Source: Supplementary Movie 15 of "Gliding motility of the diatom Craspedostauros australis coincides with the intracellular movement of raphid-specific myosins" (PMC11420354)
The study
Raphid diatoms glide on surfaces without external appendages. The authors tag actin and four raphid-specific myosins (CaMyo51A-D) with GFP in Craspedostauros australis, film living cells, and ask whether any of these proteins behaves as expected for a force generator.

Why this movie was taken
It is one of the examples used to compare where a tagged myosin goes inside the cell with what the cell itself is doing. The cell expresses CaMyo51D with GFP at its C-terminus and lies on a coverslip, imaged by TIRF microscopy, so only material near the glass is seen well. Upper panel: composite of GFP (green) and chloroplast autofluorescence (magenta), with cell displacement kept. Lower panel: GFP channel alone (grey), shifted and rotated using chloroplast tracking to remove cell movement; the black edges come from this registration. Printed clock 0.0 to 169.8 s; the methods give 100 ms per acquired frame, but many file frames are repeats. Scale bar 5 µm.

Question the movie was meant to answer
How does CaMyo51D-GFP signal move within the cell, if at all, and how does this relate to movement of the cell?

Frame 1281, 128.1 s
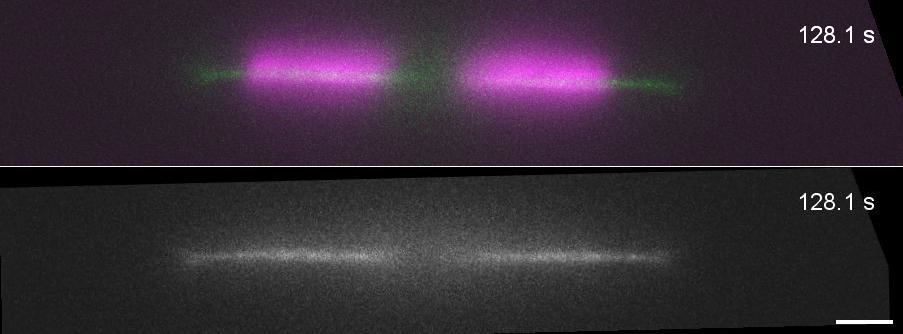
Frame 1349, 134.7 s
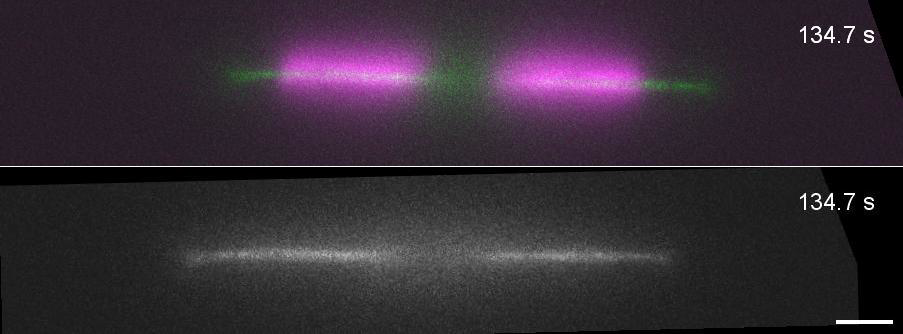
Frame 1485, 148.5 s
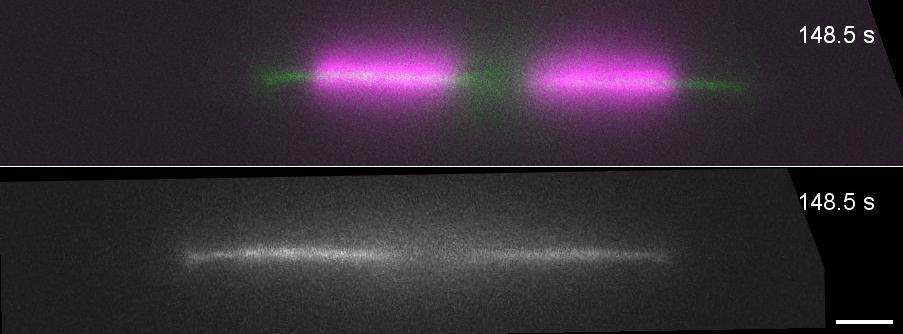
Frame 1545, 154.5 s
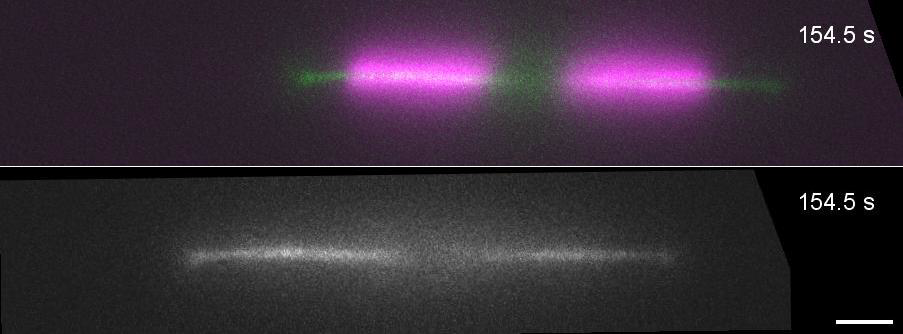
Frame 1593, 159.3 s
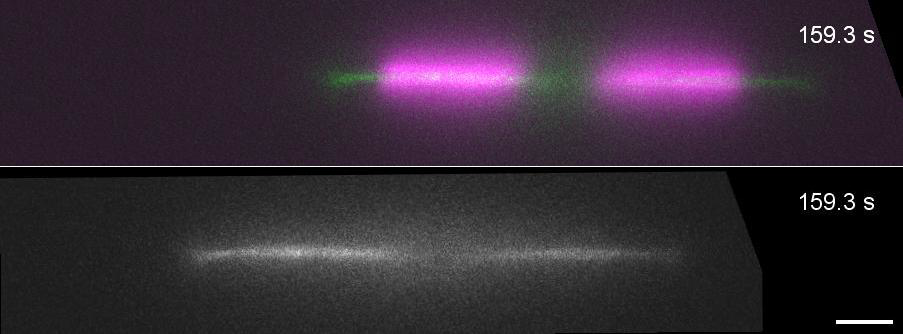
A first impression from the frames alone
Leading-branch motors run near a constant speed while trailing-branch clusters track the cell. From the earlier notes, leading-branch grains move inward at about 1.2 to 1.6 µm/s (about 2 µm/s in one burst) while the cell glides at anything from 0.3 to 1.2 µm/s. Trailing clusters followed at 143 to 154 s and 163 to 168 s move at 0.6 to 1.2 µm/s, close to the cell's speed, so they are nearly fixed over the glass. This suggests a division of labour: weakly loaded motors at the front and anchored, load-bearing ones at the rear. Few trailing tracks exist, so it is a hypothesis.

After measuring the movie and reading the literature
Front and rear motors: no consistent labour split
In a gliding diatom, 4 of 11 rear motor-protein clusters moved at close to the cell's own speed, but the others ran faster or the wrong way, and only one of three movies leans towards a front/rear difference, so rear motors gripping the glass while front motors run free is not shown.

What was not tested comes first: no channel shows load, strands or anchoring, so 'load-bearing' and 'weakly loaded' cannot be checked here. And the trailing data are too few to exclude that trailing speed follows cell speed (slope -0.45, CI -1.24 to 0.66).

A raphid diatom pulls itself along through a front and a rear raphe slit. If rear CaMyo51D clusters grip the glass, they should move back through the cell exactly as fast as it advances.

The cited tracks are real. After reversal five leading grains run inward at 1.26-1.40 µm/s while the cell does 0.37-0.94. One trailing cluster moves at 0.80 against 0.87; another at 0.68 against 0.44. The 2 µm/s burst has no support.

As a rule, it fails. Four of 11 trailing tracks are near glass-fixed, two borderline, against 1 of 7 leading (p = 0.60). Other trailing clusters go rearward at 1.40 with the cell at 1.12, forward at 0.76, and forward at 1.64 while the cell is almost stopped. The brightest leading cluster speeds up with the cell. In non-overlapping windows of 128-170 s, 4 of 15 trailing and 2 of 11 leading are near glass-fixed; 5 trailing ones are forward. Just after reversal it is 0 of 5 and 3 of 5. Strong injected glass-fixed spots were recovered, faint ones less well.

Several results go against my reading. In 128-170 s trailing movement is slower than leading (p = 0.07 or 0.014 by threshold). At the strictest cut the leading branch is flat. In Movie 6, a smoothly gliding CaMyo51D cell, trailing windows are near glass-fixed in 6 of 11 and leading in 3 of 20 (p = 0.038; 0.125 at the stricter cut). In Movie 14 the order is reversed: trailing 0 of 38 and 35 forward, leading 17 of 41. So 1 of 2 further cells leans towards the finding and 1 is opposite.

Registration drift averages about 0.03 µm/s, too little to matter.

The source paper has the ordinary account: these myosins outrun the cell in smooth gliding (Fig. 4) and may oppose each other in the two halves of slow cells (Fig. 6, text). Its pipeline figure measures the halves separately but no figure opened compares them. Contact imaging in the same species shows traction can be lost in either raphe (PMC13056149).

Conclusion, for three CaMyo51D cells: the quoted speeds are mostly right; a fixed front/rear rule is not supported. A state-dependent difference in smooth gliding is a weak, untested lead.

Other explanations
(1) Front unloaded, rear anchored, as a general rule: about 5%. For: Hh, G roughly, Movie 6. Against: forward trailing tracks, track a, Movie 14.
(2) State-dependent difference: in same-direction gliding the trailing clusters are slower and nearer the cell's speed; in slow or fluctuating cells the halves oppose. About 15%. For: Movie 6, and slower trailing windows in 128-170 s. Against: 0/5 near glass-fixed trailing windows just after reversal; Movie 6 loses significance at the stricter cut; equal slopes.
(3) Single clusters in either half transiently held on the glass: about 20%, can coexist with the best explanation. For: Hh, a. Against: chance speed match suffices; no contact image.
(4) Registration error: about 3%. Drift 9-18 px from 111 to 165 s; applied shift lags my chloroplast track by about 8 px in 144-168 s, about 0.03 µm/s on average, up to about 0.15 at reversal. Too small, and it shifts both branches alike.
(5) Uneven TIRF visibility and eye selection of bright slow clusters: likely contributor, not tested directly.

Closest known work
PMC11420354 (opened, source) is nearest: same myosin and assay; myosin faster than cell, opposite motion in the two halves; no front/rear split of the speed relation. Left as new: only the weak, unreplicated hint in Movie 6.
PMC13056149 (opened by keyword): same species, contact imaging; traction can be lost in the leading or trailing raphe. Contact, not myosin; argues against a fixed role.
PMC13104615 (opened by keyword): review; beads on the raphe move at about the cell's speed; no front/rear split in passages read.
PMC11962607, PMC10547550, PMC4014417: search openings only.

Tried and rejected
Shear analysis with time-shuffled nulls, repeated with non-overlapping windows and in the stated time span (a check gave only warnings). Bootstrap slopes at three thresholds and injected spots. Drift and applied-shift checks. Upper-panel check agrees for C, D, G, c; it disagrees for A (-1.05, and -0.8 in a check, against -1.43), for Hh (-1.05 against -0.80; a check gives -0.8 with a broad peak) and for d (-0.80, probably a bright edge; a check gives -1.3 to -1.4). The 0-111 s phase has trailing slope -0.98, nominally for the finding, but cell speed is mostly under 0.15 µm/s so models do not separate. An earlier statement of mine, that Movie 6 does not repeat the pattern, was too strong and is withdrawn. Window counts are small, thresholds chosen by me, no correction for multiple tests.

